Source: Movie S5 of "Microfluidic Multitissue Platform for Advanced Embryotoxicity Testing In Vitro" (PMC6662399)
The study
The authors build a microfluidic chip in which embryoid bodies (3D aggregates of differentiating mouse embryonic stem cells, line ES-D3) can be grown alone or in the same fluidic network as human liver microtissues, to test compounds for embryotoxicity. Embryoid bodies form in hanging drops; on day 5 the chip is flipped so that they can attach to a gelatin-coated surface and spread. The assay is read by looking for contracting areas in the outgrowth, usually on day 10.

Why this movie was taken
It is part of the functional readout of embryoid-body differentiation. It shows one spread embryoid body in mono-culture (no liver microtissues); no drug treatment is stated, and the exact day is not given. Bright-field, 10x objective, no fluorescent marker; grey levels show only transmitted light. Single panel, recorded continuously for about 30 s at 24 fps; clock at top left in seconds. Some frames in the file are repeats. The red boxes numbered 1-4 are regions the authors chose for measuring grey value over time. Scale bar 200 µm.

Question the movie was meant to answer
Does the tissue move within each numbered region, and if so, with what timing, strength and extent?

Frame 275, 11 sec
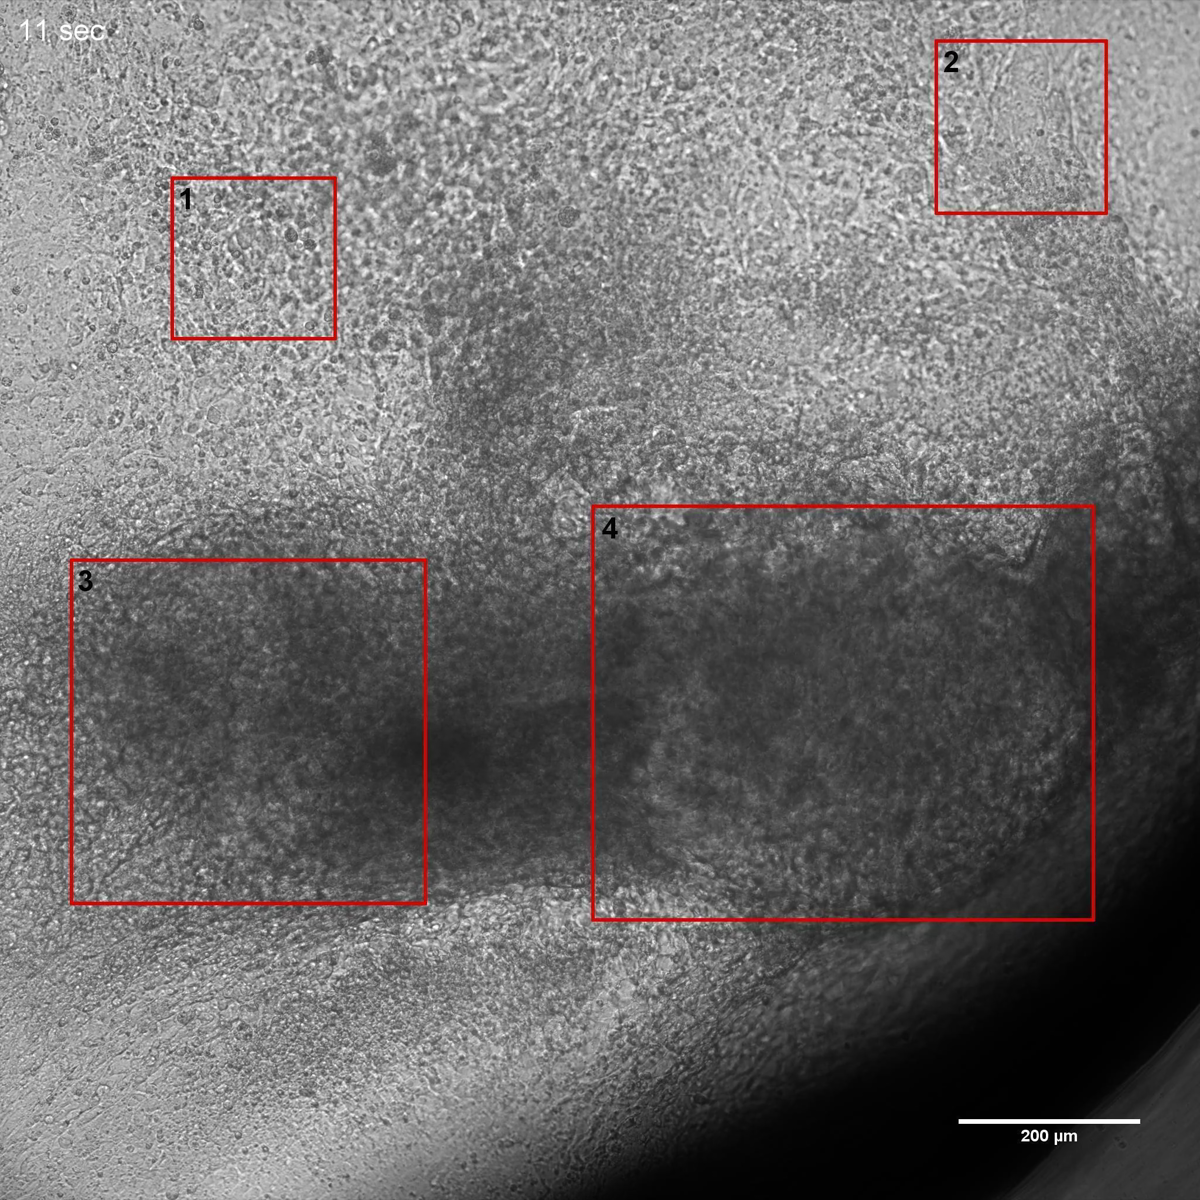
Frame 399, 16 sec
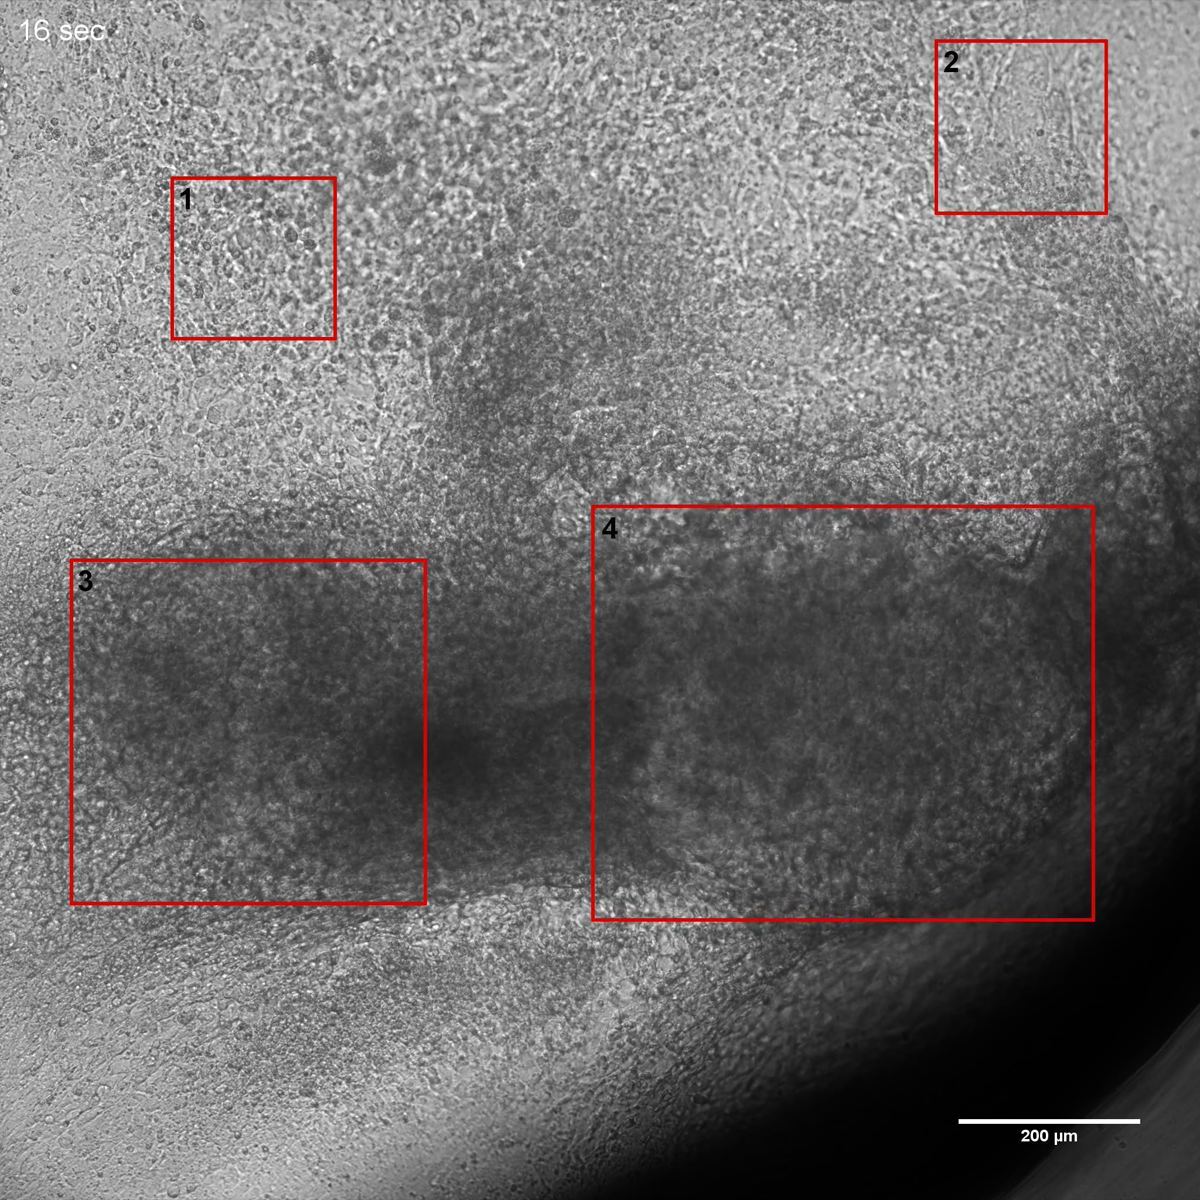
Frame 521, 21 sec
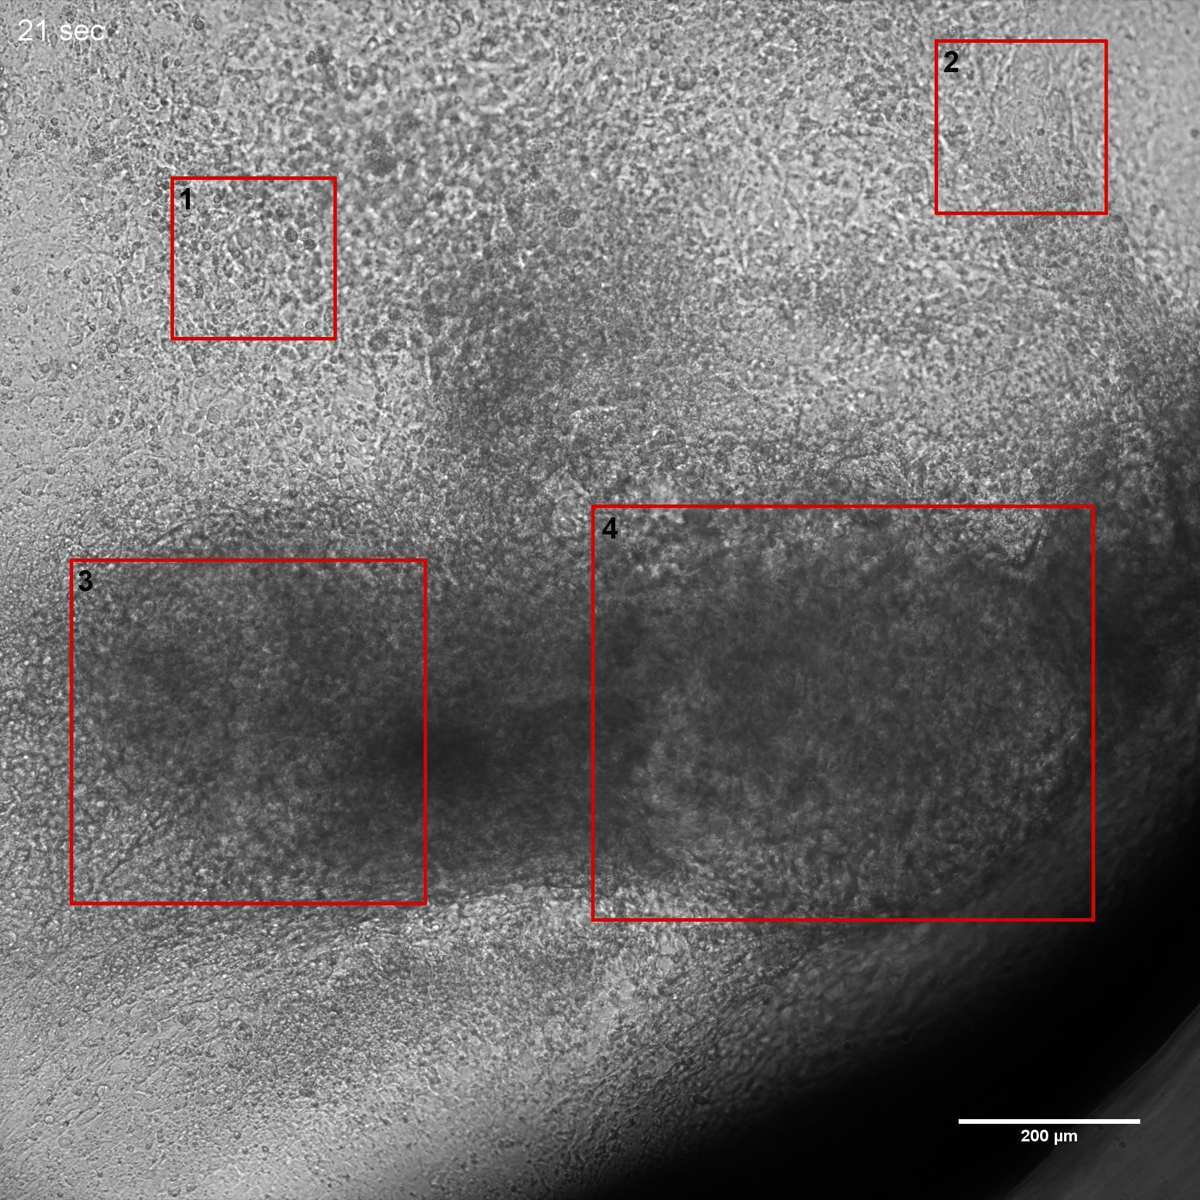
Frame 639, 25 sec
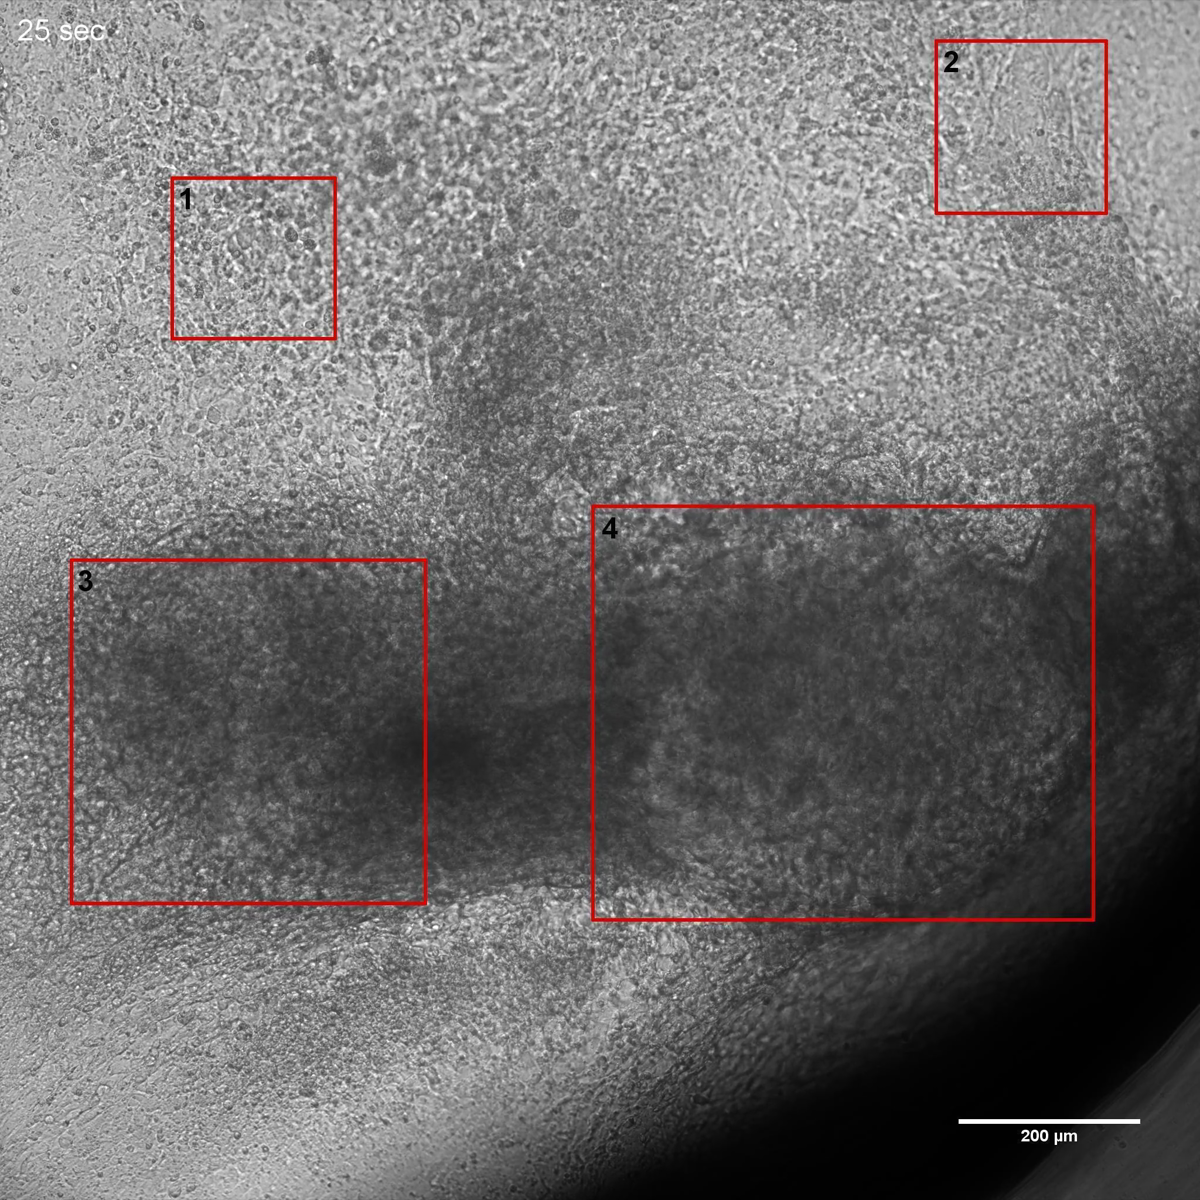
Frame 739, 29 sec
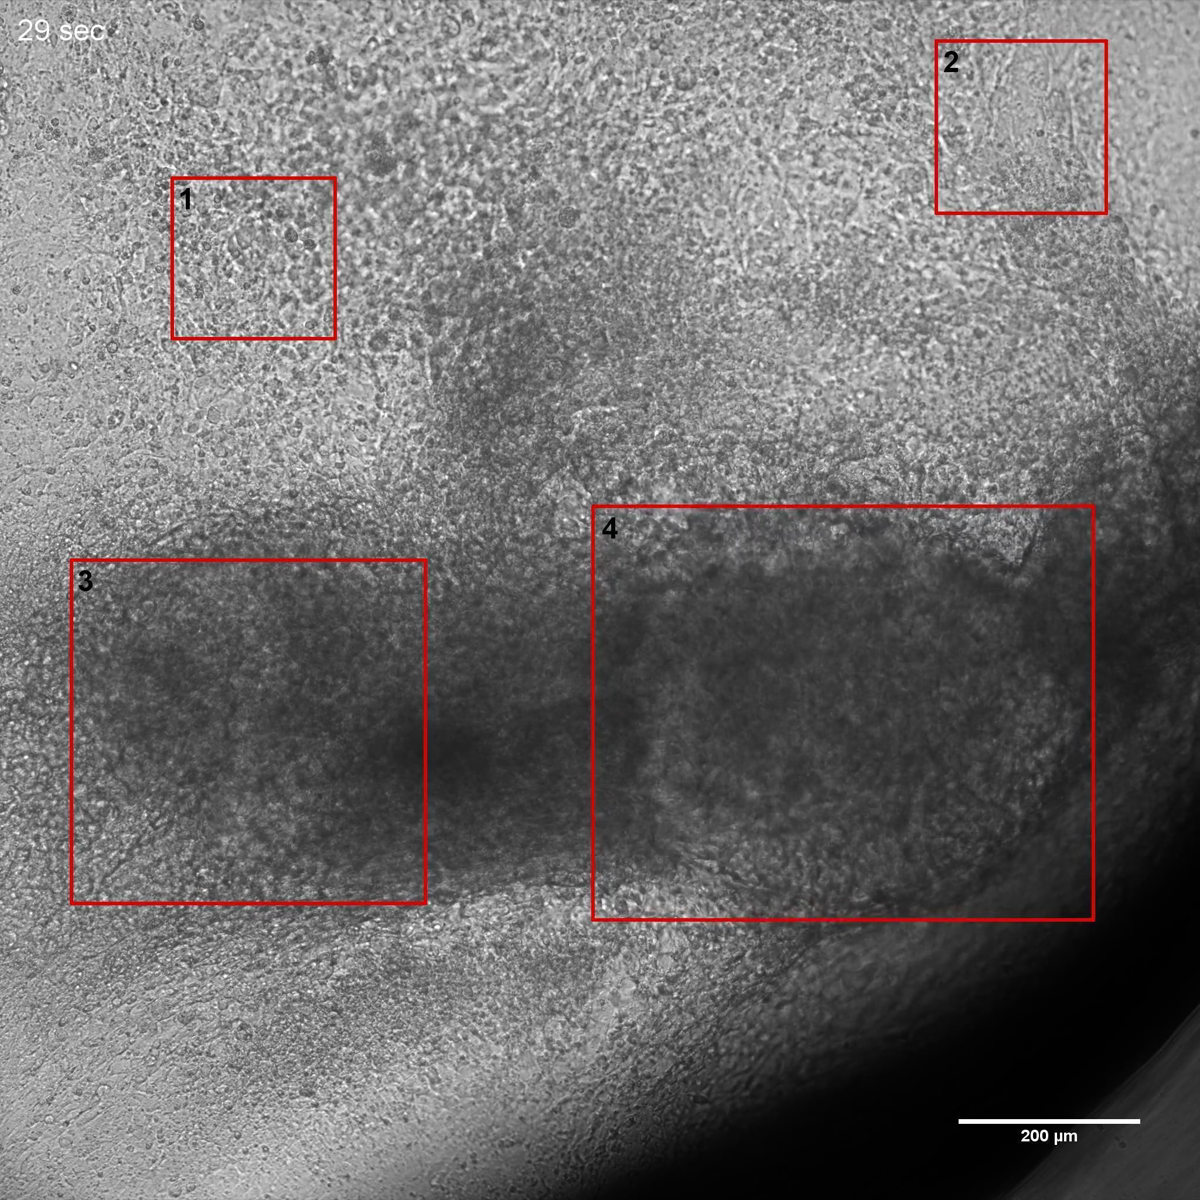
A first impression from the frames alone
Region 3's response to region 4 climbs from 2:1 toward 3:2 and 4:3 while region 4 does not slow. Frames (notes 9-14): region 3 follows every second beat of region 4 until about 21 s. It then follows two beats, skips one and follows two more, the last after nearly 0.4 s instead of about 0.2 s. Later it follows three in a row and then skips. Established: periodically driven cardiac tissue can show such ratios, either by Wenckebach-type conduction (delay grows until a beat drops) or by mode-locking of two pacemakers. Inference: simple rate-dependent block should worsen or stay fixed as the driver speeds up slightly, yet here it eases. That favours changing recovery of excitability in region 3 or the bridge, or a region 3 pacemaker drifting through locking zones. Only a few cycles of each ratio were seen, so the progression could be chance.

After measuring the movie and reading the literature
Skipped-beat conduction between two beating patches eases
In one beating embryoid body, a left-hand patch at first answers every second beat of its right-hand neighbour, then two of three (twice) and three of four (once), with later answers in a group delayed before one is missed, as in a well-known partial heart block.

Two dense patches lie on either side of a dark bridge in one spread embryoid body. Region 4 on the right beats throughout; region 3 on the left is tugged by each of those beats but contracts itself only after some. The two motions separate cleanly: about 3.7 grey levels for a tug, 8-9 for a contraction.

The tests that would settle the mechanism (voltage or calcium, pacing, cutting the bridge, a longer film) cannot be run here. Two measurements went against a simple conduction story: contraction onset within region 3 had no consistent direction, and delay did not correlate significantly with recovery over all 16 beats.

The reader's sequence is correct. Region 3 answers every second beat until about frame 520, then two and a miss, two and a miss, three and a miss. In 3 of 3 groups the delay grows: 5.1, 7.7; 3.9, 9.4; 3.7, 6.1, 9.2 frames. Delays are longer after short recovery (n=4) than long (n=12), p=0.001. Because frames are missing in places, I also used firing order: region 3 precedes region 2 in 12 of 12 beats after long recovery (one a tie) and follows it in 4 of 4 after short recovery.

This resembles Wenckebach-type conduction. All 18 timed region 3 beats follow a region 4 beat, and none occurs by itself in gaps up to 1.9 s. A slow driven pacemaker or a stretch trigger would look similar and is not excluded. Movie S4, another tissue, shows no dropped beats in 20.

'Block eased while the driver did not slow' is partly supported. At similar recovery times 0 of 9 beats were answered before frame 525 and 4 of 5 after (p=0.005, split post hoc), and the overlap survives scaling by contraction width. Region 4's interval is 20.2 versus 20.3 frames, but a change up to 7% is not excluded, and width-based clocks disagree. Its earlier speed-up from 22.8 may be a timing artefact. A pair of answers at frames 240-258, beside a stretch with missing frames, shows that 2:1 had probably already been broken near 10 s, so the climb is not steady.

The source paper plots these traces in Figure S5b; the changing ratio is visible there, but only heterogeneous beating is mentioned. The nearest paper opened, PMC12900431, shows ratio locking under imposed stimulation; a 1999 paper on propagation failures in such cultures is known to me here only by title. This is an unremarked instance of a known behaviour, in one tissue.

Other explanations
1. Region 3 is a slow pacemaker mode-locked to region 4: about 15%. Against: no free beat in gaps up to 46 frames (1.9 s), and all 18 beats fall shortly after a region 4 beat. For: a slow, strongly driven pacemaker would look the same; needs cutting the bridge.
2. Stretch from region 4 triggers region 3: about 10%. For: every region 4 beat tugs region 3. Against: tug size is the same for answered and unanswered beats, though a refractory region 3 could still skip. Not excluded.
3. Missing frames create the ratios and delays: about 5%. Against: beat counts and firing order of regions 3 and 2 do not need the clock. Missing frames remain a real threat to 'driver does not slow' and to exact recovery times; rescaled by region 3 or 4 contraction width, region 4's mid-to-late interval changes by -3% or +6%, i.e. no consistent change, but by -18% if scaled by region 2 width, so the widths do not agree as clocks.
4. Chance ordering: not excluded, three groups only and one earlier exception.

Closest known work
Nearest paper opened (passages only): PMC12900431, hiPSC-cardiomyocyte spheroids and models under periodic stimulation, with 2:1, 3:1 and higher locking ratios. Same: excitable stem-cell heart tissue answering a periodic drive in whole-number ratios. Different: imposed stimuli and models, not two naturally formed patches. Left as new: this particular mouse embryoid body, and the change of ratio within 30 s.
Probably nearer, NOT opened: Igelmund et al. 1999, Pflugers Arch, 'Action potential propagation failures in long-term recordings from embryonic stem cell-derived cardiomyocytes in tissue culture', seen only as a reference title in PMC8178324. It may already contain the same behaviour.
PMC6393571 (opened): alternating Wenckebach in a patient, growing delay then a dropped beat, different tissue.
PMC8485820 (abstract only): 3:2 and 4:3 Wenckebach in the His bundle.
PMC8178324 (passages): cluster synchronisation, no dropped beats in the matched passages. PMC5339708 (passages): propagation in hESC-CM monolayers. PMC5644204 and PMC10915086: term searches without match.

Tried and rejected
Flicker parity as a clock: flips only at 251 and 381, too ambiguous. Onset gradient in region 3: sign differs between beat sets. Delay-recovery correlation over all beats: not significant. Contraction widths as clocks: early-to-mid they absorb region 4's apparent speed-up (regions 3 and 4), but region 2 disagrees. Simple rate dependence: region 4's interval was not detectably different across the change, but up to about 7% is not excluded. First region measurement ran out of memory and was redone.

